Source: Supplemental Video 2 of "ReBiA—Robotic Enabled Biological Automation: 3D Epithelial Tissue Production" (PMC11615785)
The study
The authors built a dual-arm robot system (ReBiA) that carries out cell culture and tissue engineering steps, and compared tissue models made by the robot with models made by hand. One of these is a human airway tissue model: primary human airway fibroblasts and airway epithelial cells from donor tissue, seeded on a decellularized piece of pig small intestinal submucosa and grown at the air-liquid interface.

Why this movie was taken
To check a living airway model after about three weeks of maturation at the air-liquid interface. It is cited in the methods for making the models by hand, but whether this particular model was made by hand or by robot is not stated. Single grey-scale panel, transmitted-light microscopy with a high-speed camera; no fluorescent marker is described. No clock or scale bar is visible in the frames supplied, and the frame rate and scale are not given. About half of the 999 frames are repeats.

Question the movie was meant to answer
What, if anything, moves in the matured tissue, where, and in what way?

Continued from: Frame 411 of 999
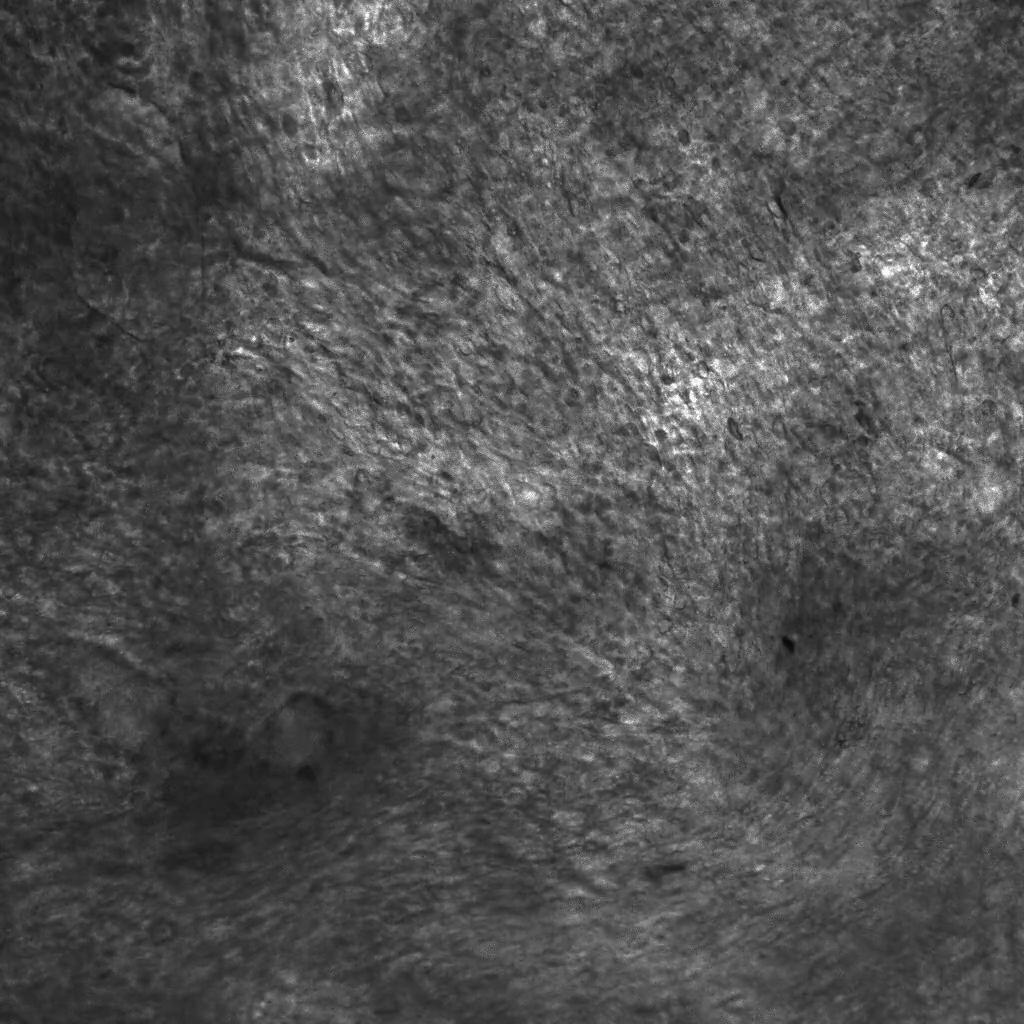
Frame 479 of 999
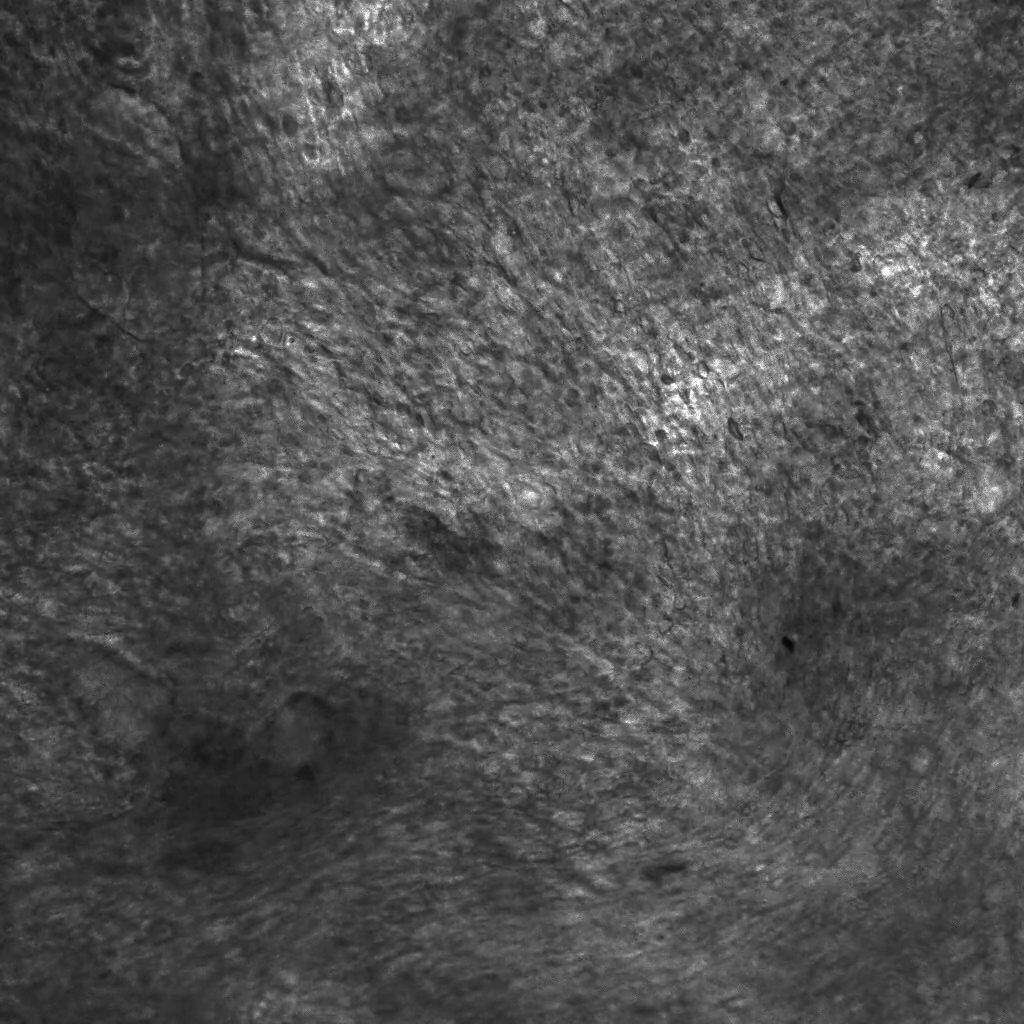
The airway epithelium completes nearly two more beats, with the same spots fluctuating most. Its cells keep their arrangement: the dark spots in the bright middle patch, the lens-shaped body and the hairpin fibre stay in place. The ragged dark body in the striped patch still swings out and back with the beat. Toward the end of the stretch a faint dark line begins to show beside it, on the side facing the dim margin, so its resting position or tilt may be starting to change.

Cilia in human airway are only about 6–7 micrometres long, and this thick, uneven sheet places many of them outside the plane of focus. The beat is therefore seen as fluctuating light rather than as bending hairs, and its weakness in the dim tissue cannot show that cilia there are absent or idle.

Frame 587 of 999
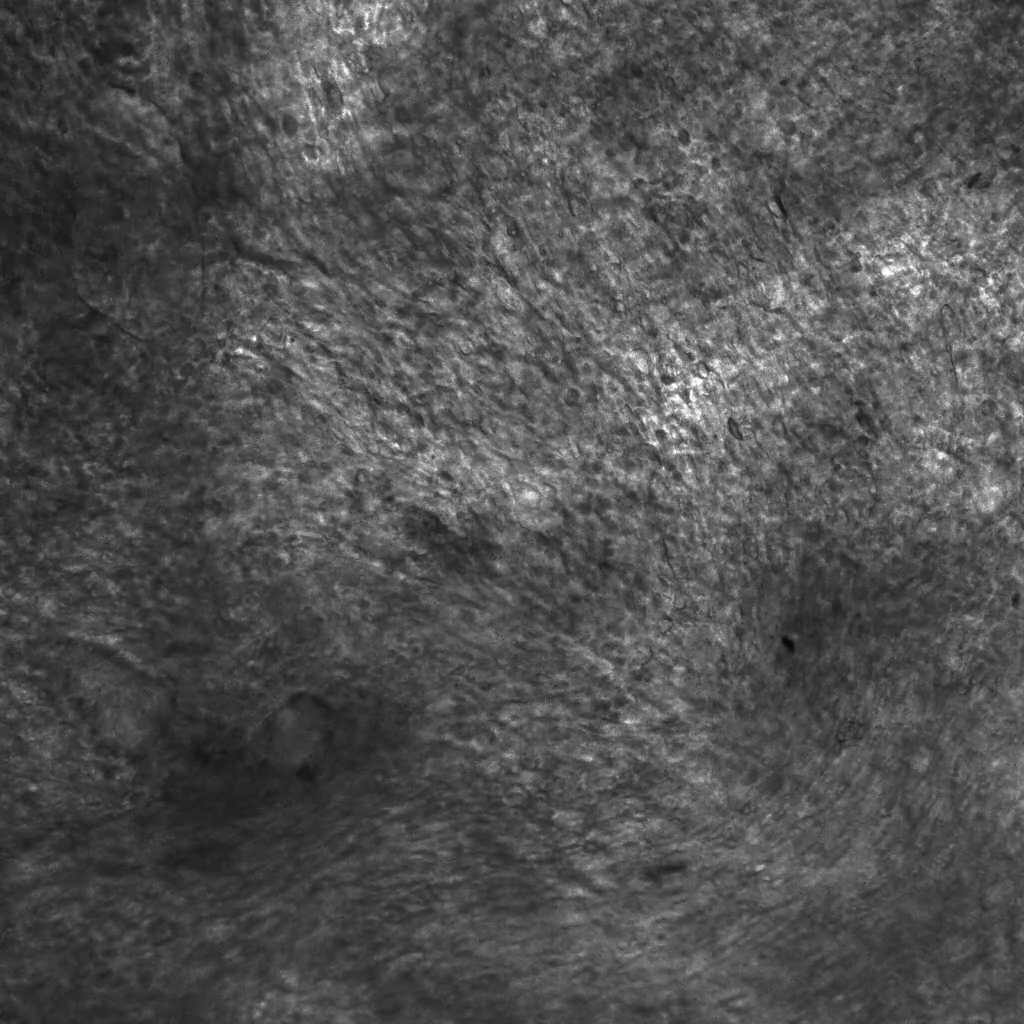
A ragged dark body on the beating surface gives way and shifts. In the striped patch beside the dim margin, it moves slightly toward that margin, away from the hairpin fibre, while tissue a cell's width away stays still. A thin dark strand emerges beyond its end as it goes. The movement is less than a tenth of the body's width and spreads over more than two beats, with the rocking continuing on top. Unlike the flicker, it does not return within the stretch.

Cilia probably rock the body and may also nudge it step by step against whatever tethers it. If it is mucus or a shed cell, this would be a very small piece of surface transport, and the strand could be a mucus thread pulled into view. A cell contracting or the body tilting would look similar. Elsewhere the epithelium beats through nearly three cycles at its usual rate, and the lens-shaped body, the hairpin fibre and the other dark bodies do not move.

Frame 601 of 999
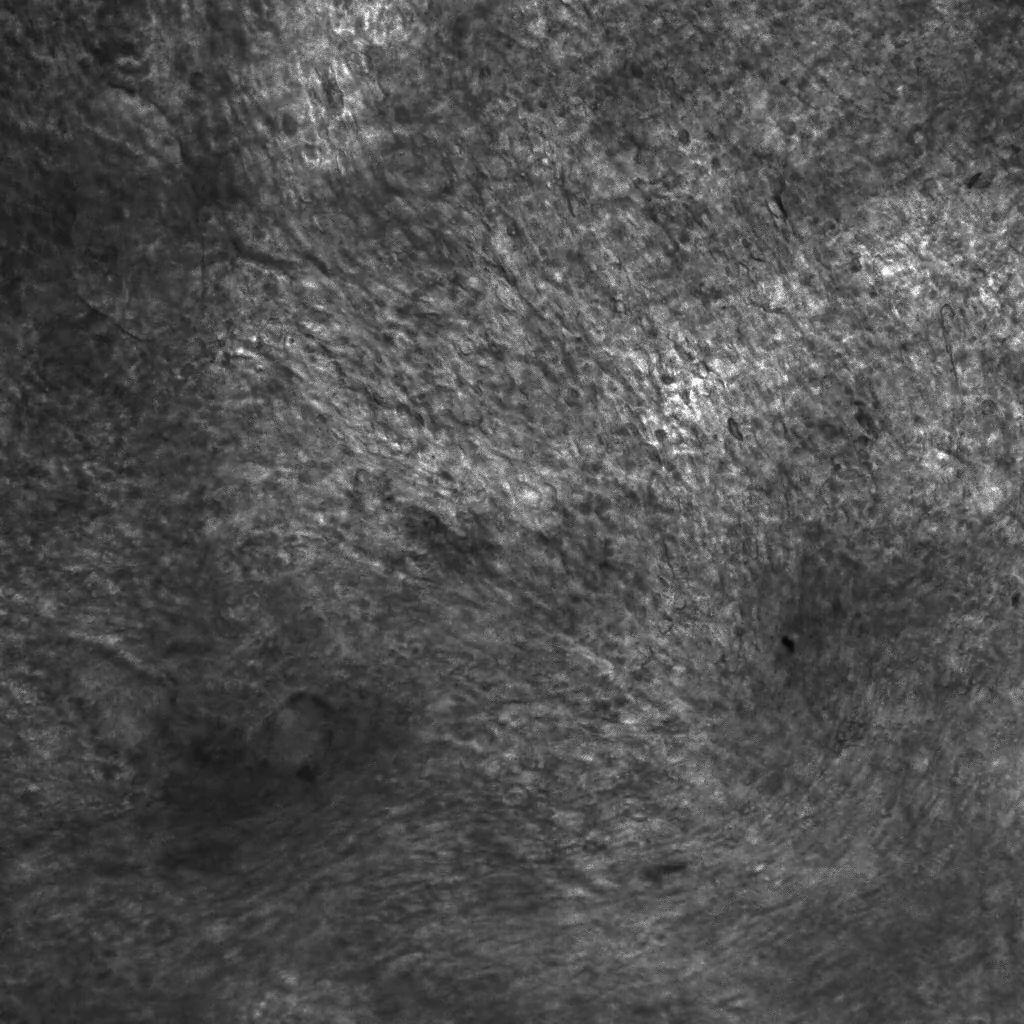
The airway epithelium passes through about a third of a beat. The fine grain of the bright middle patch and of the tissue toward the hairpin fibre changes as cilia move through part of a stroke, and the cell-sized dark spots, the lens-shaped body and the fibre keep their positions. In the striped patch the shifted dark body and its thin strand are still in their new place, so the change has not sprung back.

The stillness of the cells says little about how firmly the sheet holds together. A high-speed recording probably spans only seconds, and epithelial cells usually crawl or rearrange over minutes to hours, so even weakly attached cells could look still. Cilia, and loose material they push, are among the few things here expected to move on this timescale, and both do.

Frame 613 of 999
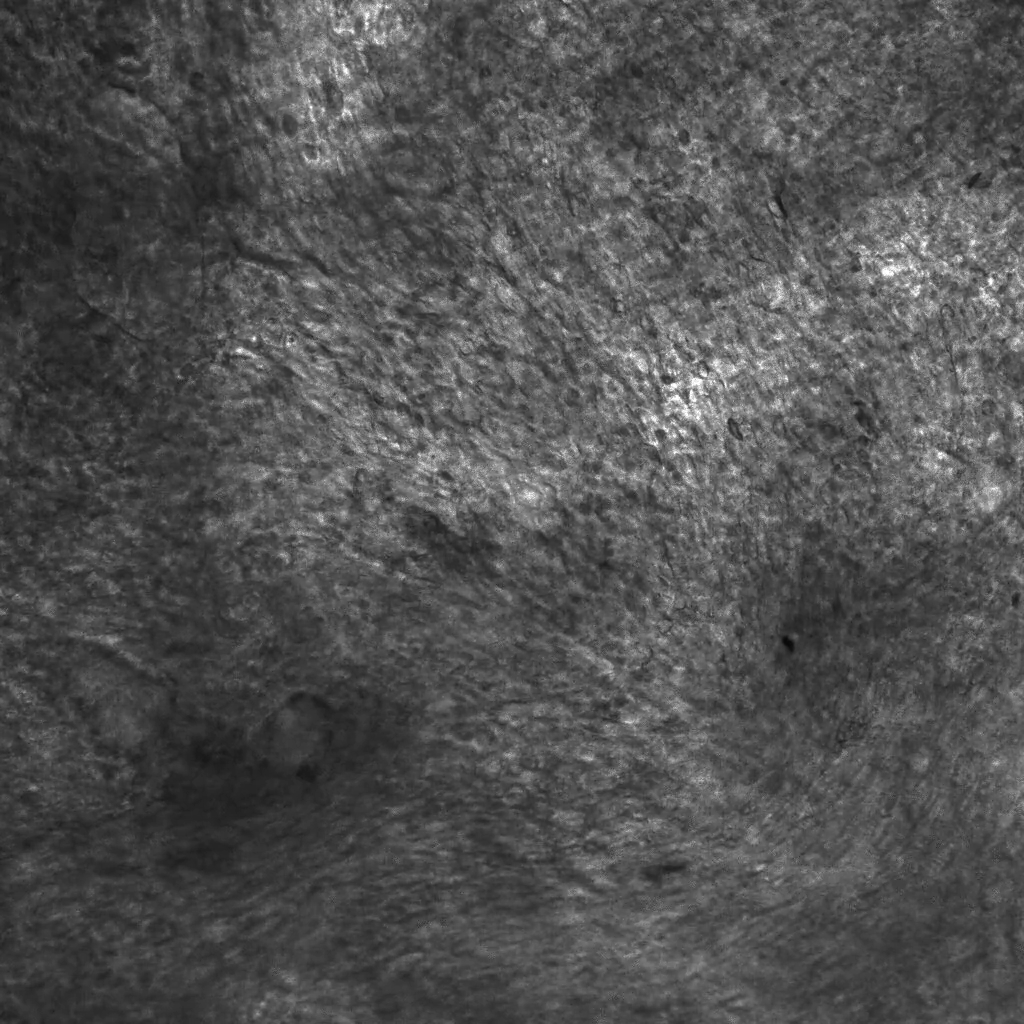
The airway epithelium moves through about another third of a beat. The fine grain between the bright middle patch and the hairpin fibre changes slightly, while the cell-sized dark spots, the lens-shaped body and the fibre keep their outlines and positions. The thin strand beside the dark body in the striped patch is a little plainer, so that body is probably still creeping toward the dim margin; nothing else is seen to shift.

Airway models grown on this kind of matrix with primary cells had beating cilia over at least 60% of the surface in other work (PMC7187987). Beating spots spread widely over the sheet here fit a well-ciliated epithelium, although the covered fraction cannot be measured reliably where thick tissue dims the signal.

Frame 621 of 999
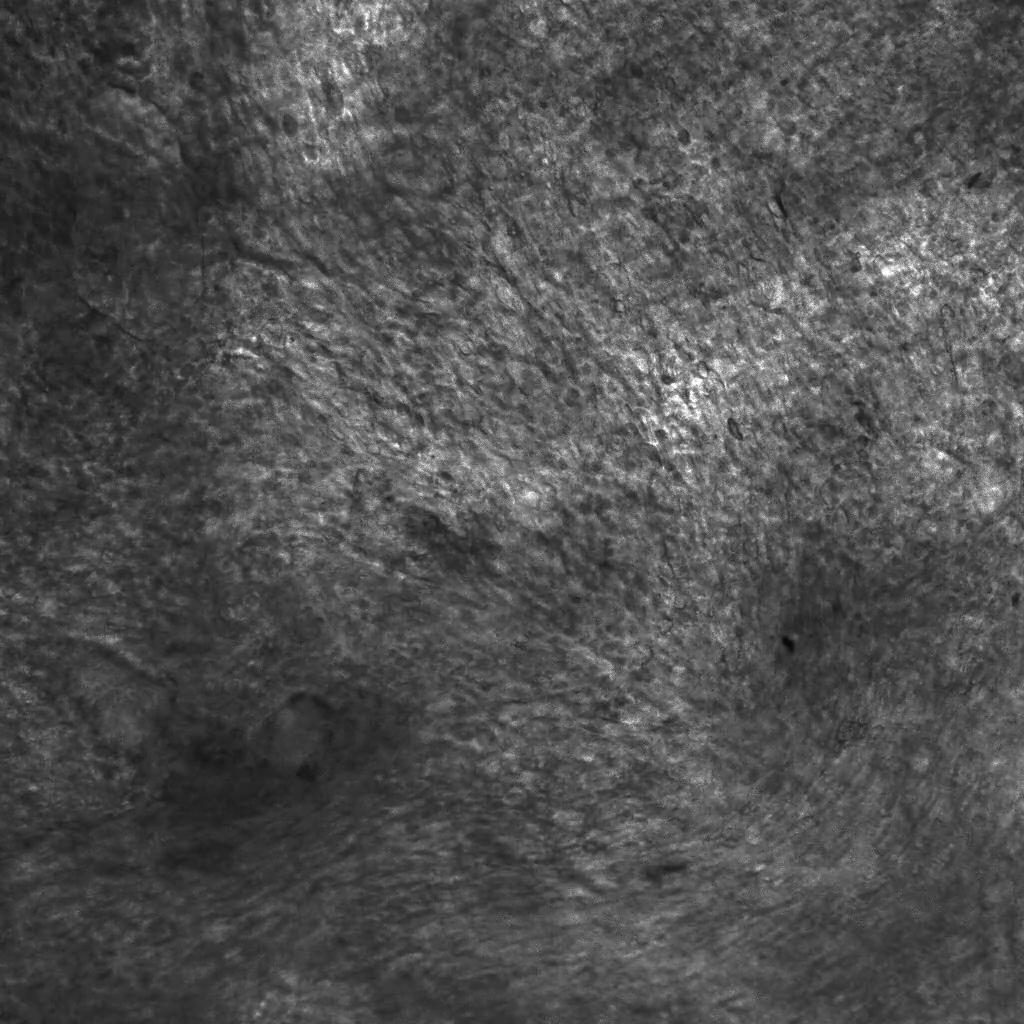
The airway tissue shows no new event over about a fifth of a beat. Around the bright middle patch, the edges of small dark streaks and specks differ slightly, as they would when cilia are caught partway through a stroke. The cell-sized spots, the lens-shaped body and the hairpin fibre stay in place, and the dark body in the striped patch keeps its new position.

Because about half the frames are repeats, one beat of the earlier rhythm takes only about twenty distinct images, and this interval holds a handful of them. At rates near ten beats per second, as measured in similar primary-cell models (PMC7187987), a whole beat would last about a tenth of a second, and cooler tissue beats more slowly. The actual rate here cannot be given without the camera speed.

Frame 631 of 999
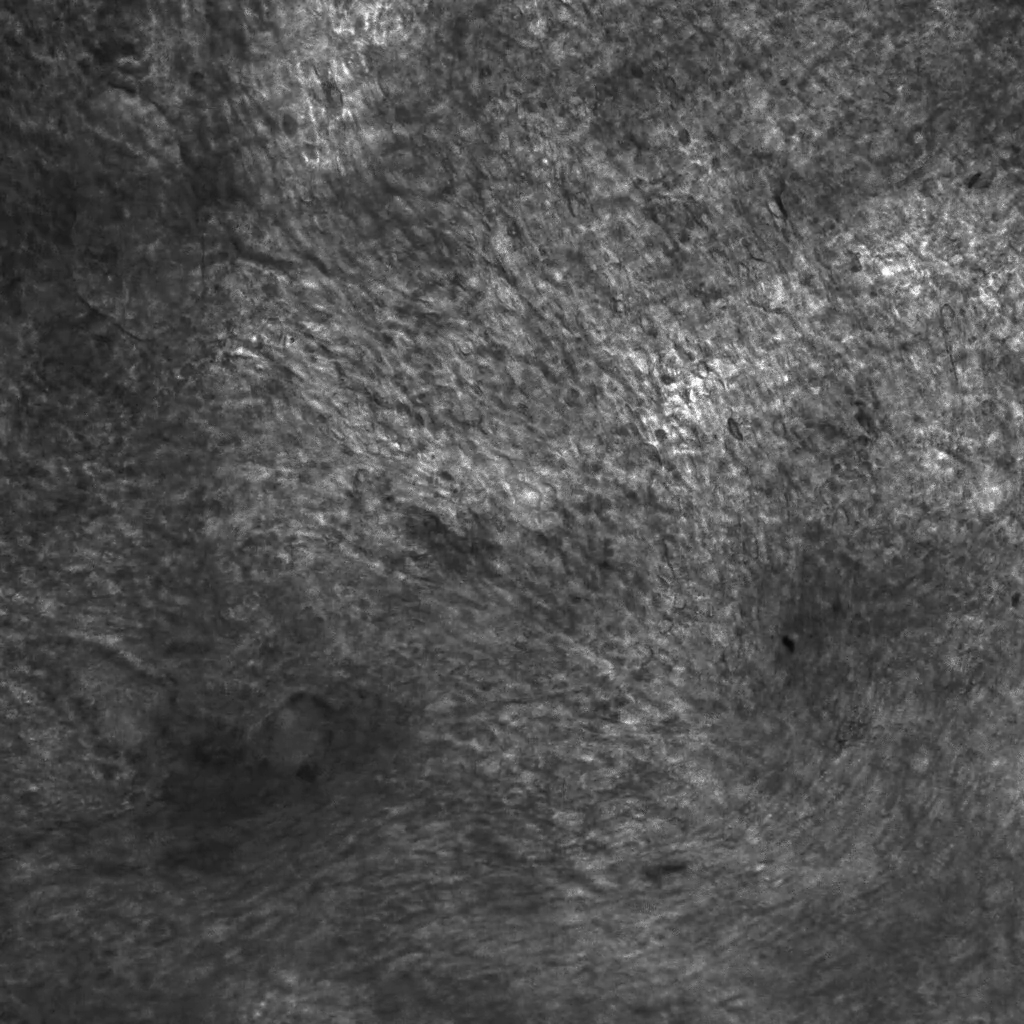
The airway epithelium covers about a quarter of a beat here. In the bright middle patch a few fine specks and short dark edges alter in contrast, while the lens-shaped body, the cell-sized dark spots and the hairpin fibre keep their outlines and positions. The strand beside the dark body in the striped patch is now nearly as plain as it is going to look if the creep is ending, but so few moments cannot show whether it has stopped.

The middle patch is again among the more changeable areas. Its bright, sharply textured tissue makes noise most obvious there, but the steady rhythm already seen in it means its cells are probably beating as well. Brightness alone cannot tell how many of them carry cilia.

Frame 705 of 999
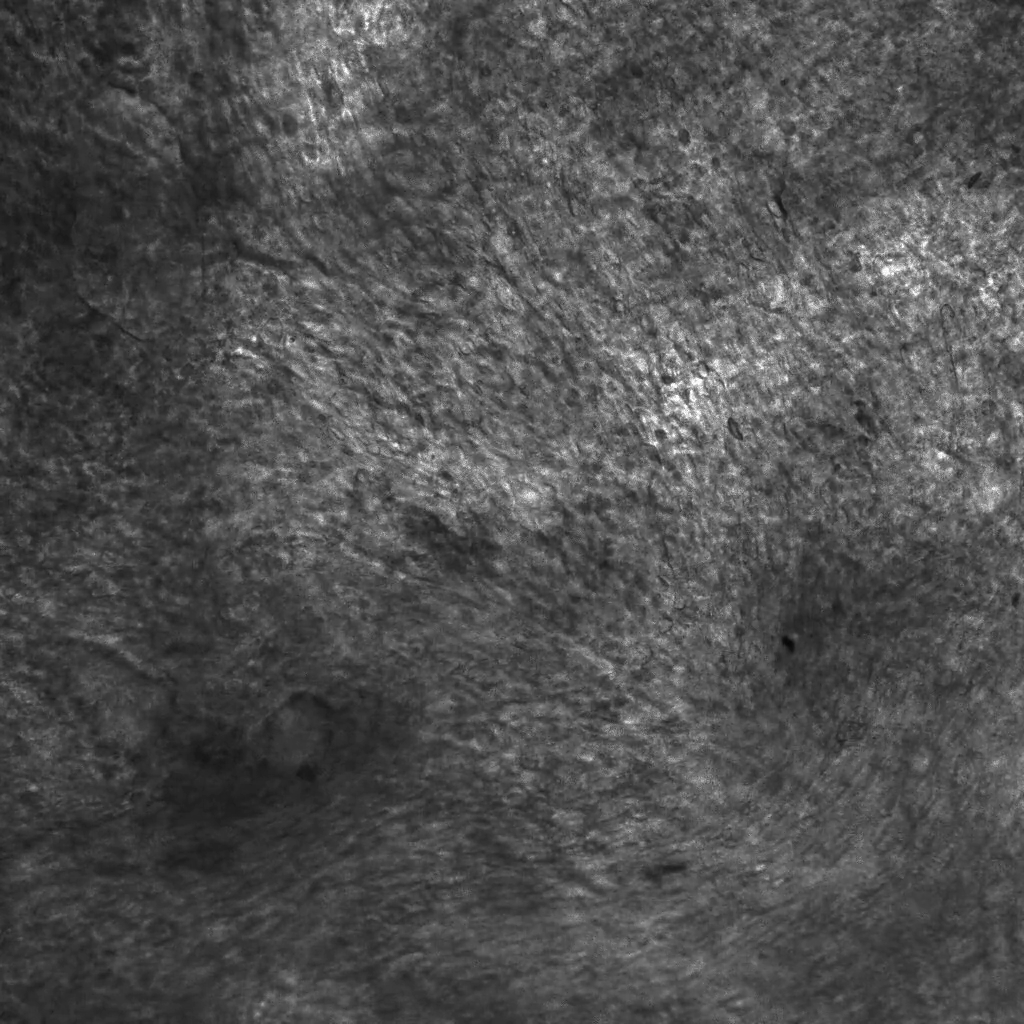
The airway epithelium completes about two beats, and the dark body in the striped patch settles. It still rocks, but its slow creep toward the dim margin has largely stopped and its strand stays visible, so whatever tethers it is holding against the cilia again.

The beating is patchy at the scale of cells. In equally bright tissue, the strongest spots swing about three times as much as the weakest, and they are largely the same spots as in earlier stretches. Noise set only by brightness would not pick out the same places each time. Fixed groups of multiciliated cells among secretory or non-ciliated neighbours would, although differences in focus across the uneven sheet could also contribute. The cell-sized spots, the lens-shaped body and the hairpin fibre hold their positions.

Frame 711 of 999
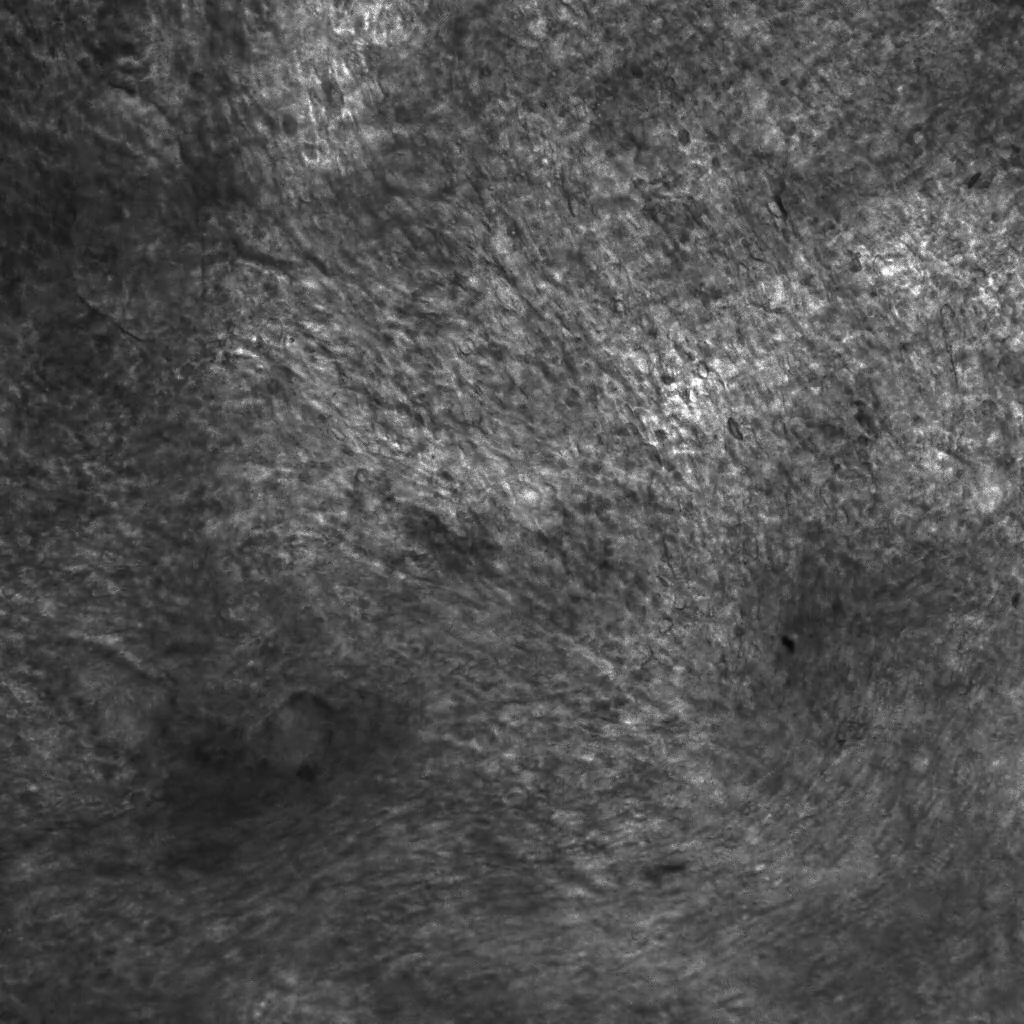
The airway tissue did not visibly change over this very short interval, about a sixth of a beat. The fine grain between the bright middle patch and the hairpin fibre varies slightly, with no more change than part of a stroke would give, while the lens-shaped body, the cell-sized spots and the fibre keep their places. The dark body in the striped patch also stays where it had settled.

With only a few distinct moments, no rhythm could be recognised from this interval alone. The steady beat of the preceding stretches makes it likely that cilia are moving here too.

